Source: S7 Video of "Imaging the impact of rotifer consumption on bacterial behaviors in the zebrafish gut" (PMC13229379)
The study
The authors raise zebrafish larvae germ-free, give them a single species of gut bacterium, feed some of them rotifers (live prey, about 100-300 µm, UV-treated to remove most of their own microbes), and image bacteria inside the living, anaesthetised fish by light sheet fluorescence microscopy.

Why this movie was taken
It is a time-lapse of one fed wild-type larva carrying only Enterobacter ZOR0014. Larvae were inoculated at 5 or 6 days post-fertilization, fed about three hours later and imaged the next day. Cyan: green channel, GFP made constitutively by the bacteria; rotifers and host tissue also autofluoresce in this channel. Magenta: red-channel autofluorescence from gut and rotifers, with no red label. Strong overlap looks white. Each frame is a maximum intensity projection of a 3D stack, stitched from several adjacent sub-regions along the gut, so straight-edged blocks of background can appear. One frame every 15 min, printed clock 0 to 210 min. Scale bar 200 µm.

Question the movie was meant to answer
In a fed larva, where is the rotifer material over time, and does the spatial arrangement of the bacteria change, and if so when and where?

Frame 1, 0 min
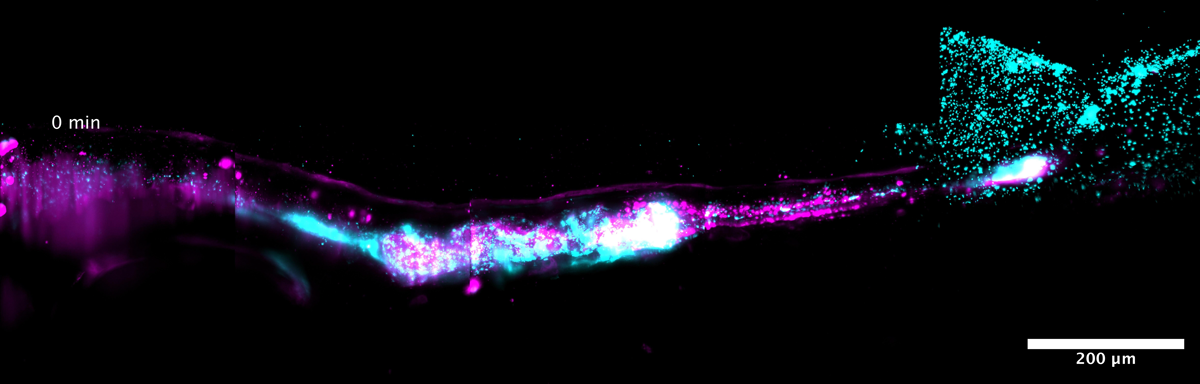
The larval gut is a muscular tube with a wide anterior bulb, a narrower midgut and a short hindgut ending at the vent. Its lining secretes mucus and absorbs food, while smooth-muscle contractions mix the contents and carry them toward the vent. Enterobacter, the only resident species, must hold its place against that flow. In earlier work on larvae, strains that do not swim in the gut, Enterobacter among them, live as aggregates that build up, collapse by expulsion and regrow (PMC7112236). Rotifers add nutrients, surfaces and moving bulk, and the experiment asks whether their passage reorganises the bacteria.

At the start the gut is loaded unevenly. The bulb, at the mouth end, holds no bulky food, but dozens of separate GFP-channel specks are scattered through it, probably dispersed bacteria. The meal, about 400 µm long, already sits in the midgut. In it GFP-rich patches, probably clusters, mingle with autofluorescent material, and its rear end is compacted and intensely bright in both channels. A smooth green-channel streak, about 130 µm long, lies between bulb and meal. The midgut behind the meal shows a granular autofluorescent lining, perhaps including the lysosome-rich enterocytes known there (PMC9464190), around a thin central thread. A second dual-channel mass, about 100 µm long, nears the vent. The specks around it fill the fin fold outside the gut, so I would not count them as gut residents.

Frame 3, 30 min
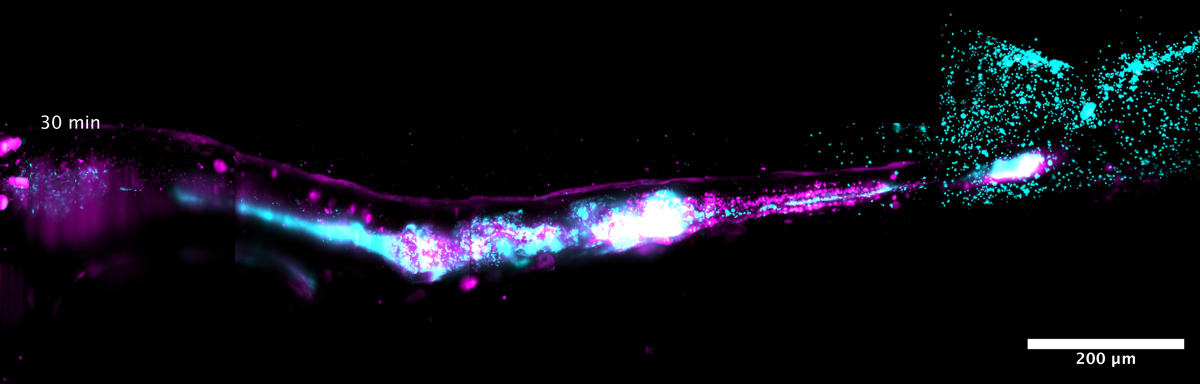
The gut is rearranging its contents locally, with no sign yet that it is carrying the meal toward the vent. The compacted dual-channel mass at the rear of the meal and the smaller one near the vent both stay where they were. Such bulky material is probably held while weaker contractions knead what surrounds it.

Within the midgut, GFP-rich patches along the dorsal side of the meal thin by 15 min, while a GFP-rich cap appears on its ventral side, toward the belly skin. A gap also opens between the compacted mass and the patch ahead of it, and both changes persist at 30 min. Within 15 min, rolling or squeezing of existing material is more likely than growth.

The green-channel streak ahead of the meal extends roughly 130 µm toward the mouth, in two steps, and reaches the outlet of the bulb. Forward-directed contractions could push contents this way. The streak is smooth and unresolved, so it could be dense bacteria or autofluorescent food fluid.

The bulb keeps its scattered GFP-channel specks. They regroup by 15 min, and by 30 min form a cloud toward the mouth, many drawn out into short streaks, as bacteria moving during the scan would be. The stretch between the bulb and the streak loses most of its specks.

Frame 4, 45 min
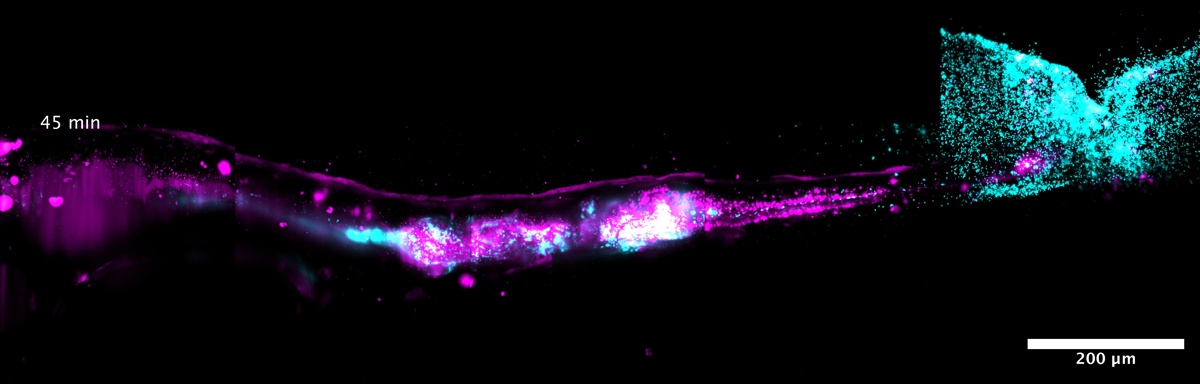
The hindgut has emptied. The compact dual-channel mass that sat near the vent for the first 30 min is gone by 45 min, leaving only weak, mostly red-channel autofluorescence, probably the gut wall and some residue. Expulsion through the vent is the likeliest explanation, since digestion or bacterial death would hardly remove so dense a plug in 15 min and no equivalent mass appears upstream. The midgut's central thread has also thinned, so the same propulsive episode may have drawn on it.

The bulb loses its dispersed bacteria, if that is what the specks were. Dozens of GFP-channel specks filled it at 30 min, and only a handful remain at 45 min, while its red autofluorescence is unchanged. The whole green-channel image dims by about half, as fixed cells near the mouth show, but the specks fall further than that. Swallowing-end flow or contraction could have carried them back; their destination is unseen.

The midgut keeps its bulky food, including the compacted mass, so clearance is regional. The green-channel streak ahead of it fades to a bright stretch about 70 µm long against the food, more than the general dimming explains, whereas the thinner GFP-rich patches in the meal may only reflect it.

The speckling around the vent thickens within the fin fold. Expelled bacteria could contribute, but so could local contrast, so it cannot measure bacterial loss.

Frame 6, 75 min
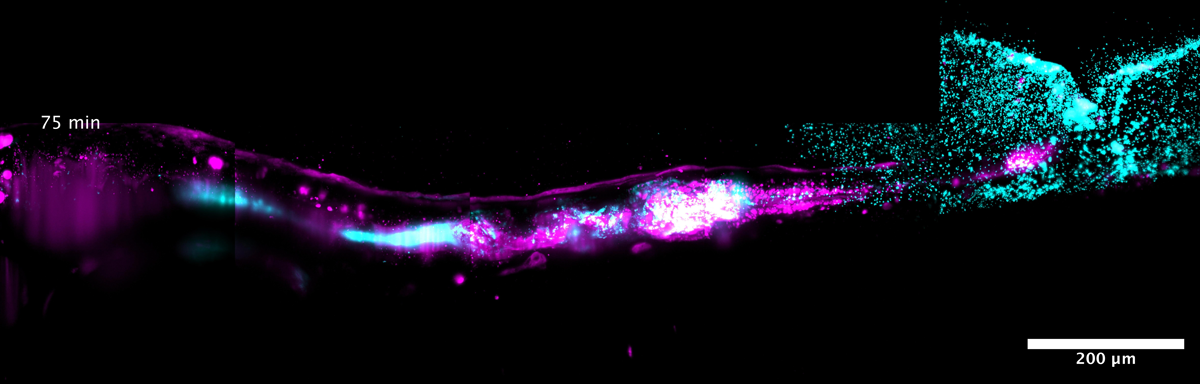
The gut is now carrying the bulk of the meal toward the vent, in a step rather than a steady flow. The food in the midgut barely shifts until 60 min. By 75 min the leading compacted mass, the patch ahead of the bulb side and the trailing food have all moved back about 50-70 µm, while nearby tissue landmarks stay put. Net propulsive contraction, or relaxation ahead of the plug, probably drove this.

The green-channel streak lengthens behind the food from about 70-80 to 150 µm, its anterior end nearly fixed. If these are bacteria, spreading or inflow into the vacated lumen explains most of this better than division, which would have to be very fast. A second, compact green-channel stretch brightens at the outlet of the bulb by 60 min, about 100 µm long. The bulb itself now holds only a few scattered specks, so bacteria formerly dispersed there may have been gathered into this stretch, although the transfer is not seen.

The hindgut handles another small load: a dual-channel streak appears near the vent at 60 min and is gone by 75 min, supporting repeated expulsion. Whether it carried bacteria is unresolved. The new straight-edged speckle looks like a contrast effect, not bacterial spread.

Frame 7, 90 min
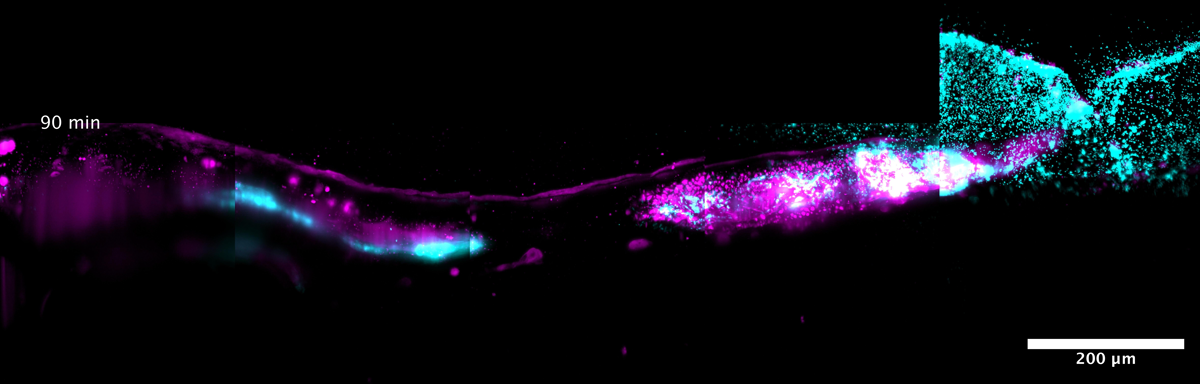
The gut now carries the whole meal through the midgut in one large step. Food moves back by roughly 240-290 µm, against 50-70 µm in the previous interval, and its compacted leading mass reaches the hindgut. The order is preserved, so a contraction behind the food, with relaxation ahead, probably pushed it as a train. The wall stretches around the load where the lining was narrow, and the dense mass develops a waist, perhaps from local squeezing. None of this train has visibly left the vent.

The green-channel streak does not follow. Its posterior end shifts only about 30 µm, leaving some 200 µm of nearly empty lumen behind the food. It now joins the more anterior stretch in a thin, nearly continuous band. If these are bacteria, the meal splits the population: some stay forward, while GFP-rich patches appear to ride with the food. This weakens my earlier idea of simple inflow into vacated lumen. Contrast jumps at the tile seam, so the leading green-channel cap is not evidence of bacterial enrichment.

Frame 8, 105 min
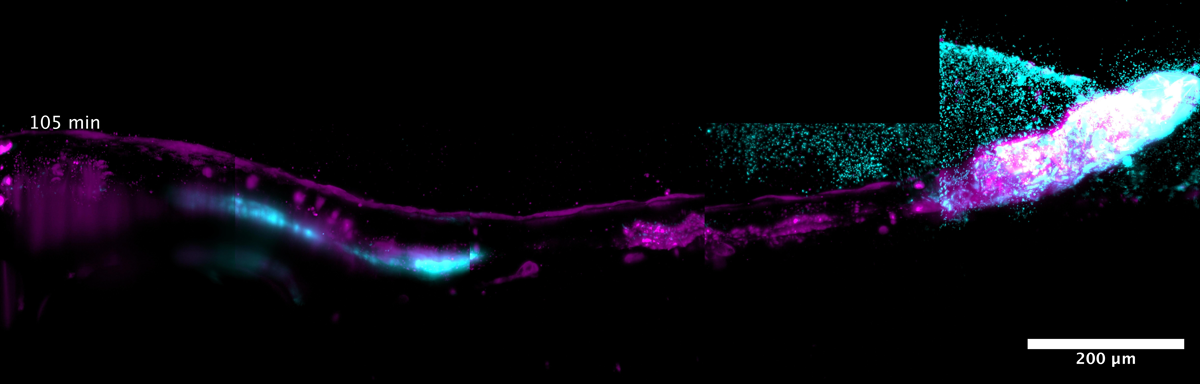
The larva is now defecating the meal. The food train seen crossing the midgut at 90 min has moved back again, its trailing end by about 370 µm, and packs into the hindgut with its front extending at least 150 µm past the notch in the fin fold that marks the vent. Coordinated hindgut contraction and opening of the anal sphincter probably drive this. The mass remains coherent and swollen, with folded, sheet-like material at its front, perhaps rotifer casing or mucus.

Behind it the rear of the midgut collapses from its stretched shape, leaving only crumpled, red-channel autofluorescent lining or residue. The GFP-rich patches that rode with the food are gone from there, so attached bacteria are probably leaving too. Saturation and local contrast prevent counting them.

The anterior green-channel band stays put: its posterior end, and the faint gap between its two bright stretches, barely change, although its front stretch creeps back about 10-15 µm. If bacterial, this forward population has escaped the purge, strengthening the idea that the meal splits it.

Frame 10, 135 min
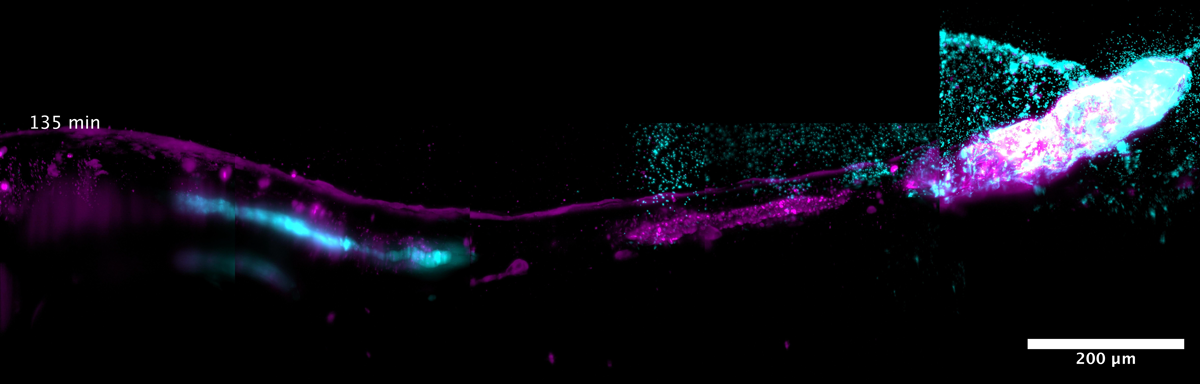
Defecation has stalled with the stool half out. The mass stays attached and coherent across the vent, and its waist and rear hold within about 5 µm of the fin fold; most of its apparent withdrawal is the whole tail shifting. Only the rounded outer tip, now within view, may have drawn in by about 10 µm. The hindgut and sphincter probably still grip the mass, and propulsion has weakened. The tip shows fine strands in a smooth green-channel cap, perhaps mucus around food remains, though dense bacteria cannot be excluded.

The rear of the midgut remains without food. Its crumpled lining or residue settles by 120 min into a smoother, granular red-channel strip, consistent with the wall relaxing after the purge.

The anterior green-channel band keeps both ends nearly in place, but redistributes inside them. Its front bright segment lengthens and its brightest point moves back by roughly 30 µm, while the posterior clump becomes smaller and more diffuse. If bacterial, this population is probably being drawn slowly along and mixed locally; growth alone would not shrink the clump. It has not refilled the rear of the midgut within 30 min of the purge.

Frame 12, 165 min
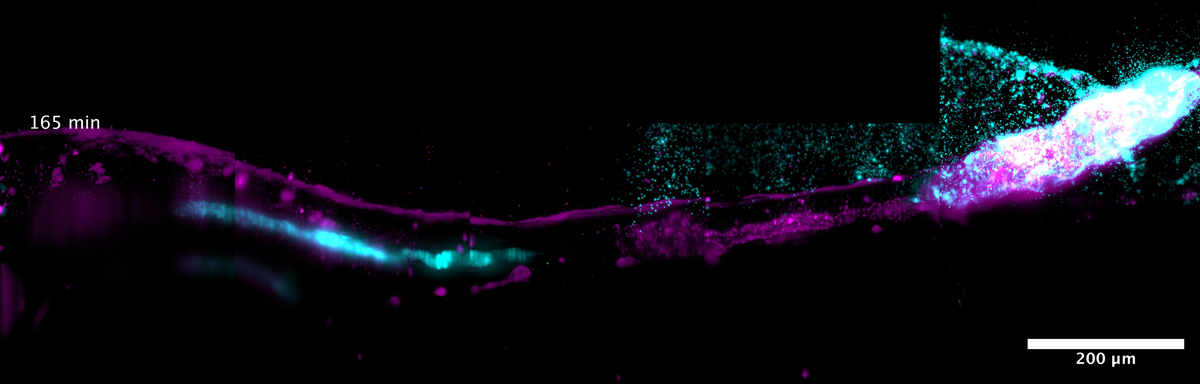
The contents left in the front of the gut have begun spreading back toward the emptied rear of the midgut. The posterior edge of the green-channel band advances by about 75 µm between 135 and 165 min. The bright front segment also moves back about 50 µm, continuing its slow backward drift of the previous half hour. The anterior end and posterior clump stay nearly fixed, so the band is stretching rather than sliding as a plug. Gentle mixing contractions with a net backward push probably carry it. If it is bacterial, growth may add cells but does not explain the shifted segment. The edge first emerges at a tile seam, but its continued advance supports real movement. Most of the midgut behind it still lacks food or a strong green-channel signal.

At the vent, the stool remains held, moving no more than about 5 µm relative to the fin fold. It is neither released nor drawn back, which suggests that propulsion and gripping are nearly balanced or that both are weak. Attached bacteria could leave from its exposed end, but saturation hides their number.

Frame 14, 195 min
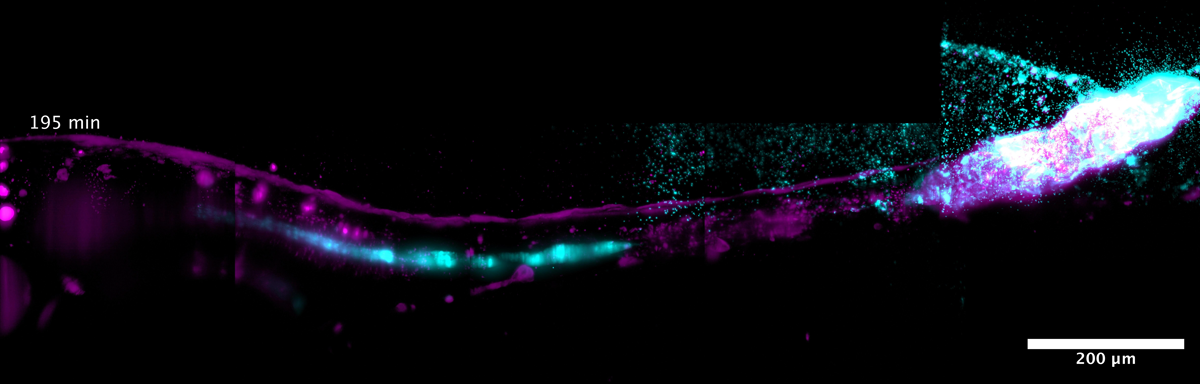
The contents left at the front of the gut are now being carried back into the emptied rear of the midgut. The posterior edge of the green-channel band advances about 50 µm by 180 min and another 80 µm by 195 min, while tissue landmarks barely move. Meanwhile the front of the band dims, its bright segment shortens and moves back, and new bright patches appear behind the nearly stationary posterior clump. Backward transport, probably by gentle contractions, explains this better than growth in place. If this is bacterial, survivors of the purge are moving down the midgut without bulky food to carry them. That could become reoccupation of the midgut or a delayed clearance; these frames cannot say which.

The midgut itself is probably active: its granular red-channel strip holds until 180 min, then bunches into a shorter, thicker patch by 195 min.

The stool remains gripped across the vent. It slips inward by only about 5 µm by 180 min and then holds, so there is no progress toward release.

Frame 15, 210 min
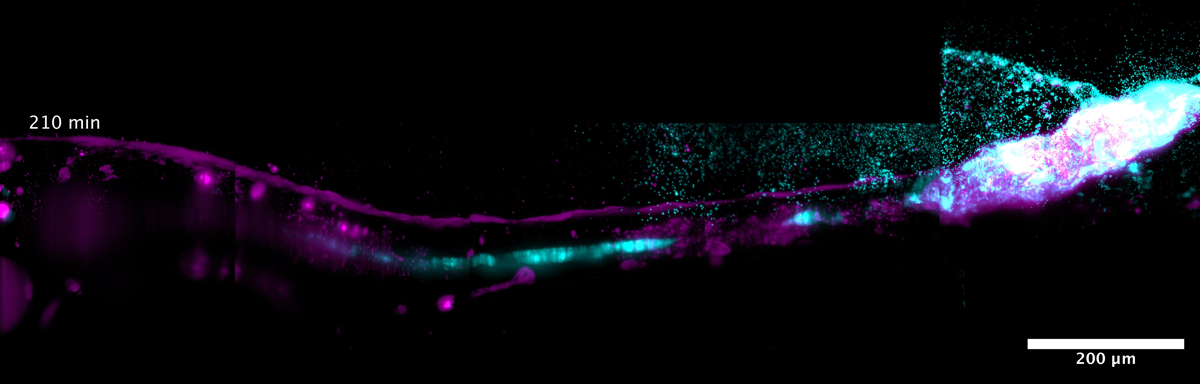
The gut now carries the forward contents back as a whole, rather than stretching them out. The posterior edge of the green-channel band advances another 50-60 µm, while its front fades from roughly 150 µm of lumen, and its bright patches even out into a smoother strand. The vacated lumen shows almost no green-channel signal, so the band was movable contents and not fluorescence of the wall. It also carries little red signal, unlike the rotifer meal, which makes bacteria the likelier identity, though food fluid is not excluded.

A separate green-channel patch, about 50 µm long, appears in the rear of the midgut some 150 µm ahead of the band, within the granular red-channel material. If these are bacteria, a contraction probably pinched off and propelled a cluster. Growth could not plausibly build that patch in 15 min, but stray food residue could. The forward population survived the purge without necessarily having a secure refuge: with the front emptying behind it, this now looks more like delayed clearance than settlement.

The stool stays gripped across the vent, shifting little relative to the fin fold. Green-channel signal rises just upstream of it, perhaps from arriving material, though altered contrast could contribute.

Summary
The larval gut is a muscular tube that holds, mixes and expels its contents. Here, it moved food in bursts. At 0 min, the main meal already lay in the midgut, with GFP-rich and autofluorescent material mixed, probably bacteria and rotifer remains; a smaller load sat near the vent, and the bulb held dozens of scattered GFP-channel specks, probably dispersed bacteria. By 45 min the load near the vent had gone, probably expelled, and so had most of the bulb's specks. The main meal stayed largely in place until 60 min, moved back about 50-70 µm by 75 min, then roughly 240-290 µm by 90 min. By 105 min it had left the midgut and packed across the vent, where the stool remained until 210 min, shifting by no more than about 10 µm.

Propulsive contractions behind the food, with relaxation ahead, probably drove these steps. A green-channel band, probably bacterial, stayed forward during the purge. Its front bright segment crept back from about 90 min, its posterior edge moved back after 135 min, and by 210 min its front had faded and a separate patch lay in the rear of the midgut. Transport explains this better than growth.

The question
The movie answers the question partly. It locates the food clearly: in the midgut until 60 min, moving back at 75 and 90 min, and across the vent from 105 min. The green-channel distribution also changes. At 0-30 min, specks are dispersed in the bulb, a streak lies ahead of the meal and GFP-rich patches mingle with it. By 45 min the bulb has lost most specks, and by 60 min a compact stretch lies at its outlet. By 90-105 min, patches have travelled with the food while the band remains forward; from 150 to 210 min the band moves back. This suggests that the bacterial population splits during the purge and later redistributes. The band carries little red signal and leaves dark lumen behind it, which favours bacteria over rotifer or wall fluorescence. However, food autofluorescence, saturation and changing contrast, including a halving of green-channel brightness at 45 min, prevent counting. In the study's companion movies, an unfed larva holds Enterobacter mainly as a dense elongated clump, and a fed one shows many separate cells around the food. Still, one time-lapse without its own unfed control cannot show that rotifers caused the change.

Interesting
1. Dispersed bacteria disappear from the bulb, while the forward band escapes the food purge and then moves back without bulky food. Mucus or weak anterior flow might retain the band temporarily. The movements are clear; bacterial identity is likely but not proven. Red-labelled bacteria compared with inert beads, in fed and unfed larvae, plus fed germ-free larvae, could test this.

2. The meal waits, then crosses the midgut within about 30 min, keeping its order. Another fed larva in the study, without bacteria, also held a rotifer mass in the bulb and then passed it to the hindgut in steps within about 75 min, so such bursts do not require Enterobacter. Gut stretch might trigger coordinated propulsion. I am confident of the stepwise transport but not the trigger. Imaging every few seconds with calcium reporters in enteric neurons and smooth muscle, while varying meal size or using *ret* mutants, which lack intestinal neurons and have reduced peristalsis (PMC5130169), could test it.

3. The stool stays across the vent for at least 105 min. The uninoculated fed larva likewise kept one there for 285 min, so bacteria are not needed to hold it. Weak propulsion, sphincter grip or mucus could do so, as could anaesthesia or mounting. Retention is clear; its cause is not. Comparing unanaesthetised larvae, and larvae mounted with the vent free, would help; sampling water near the vent could test bacterial shedding.

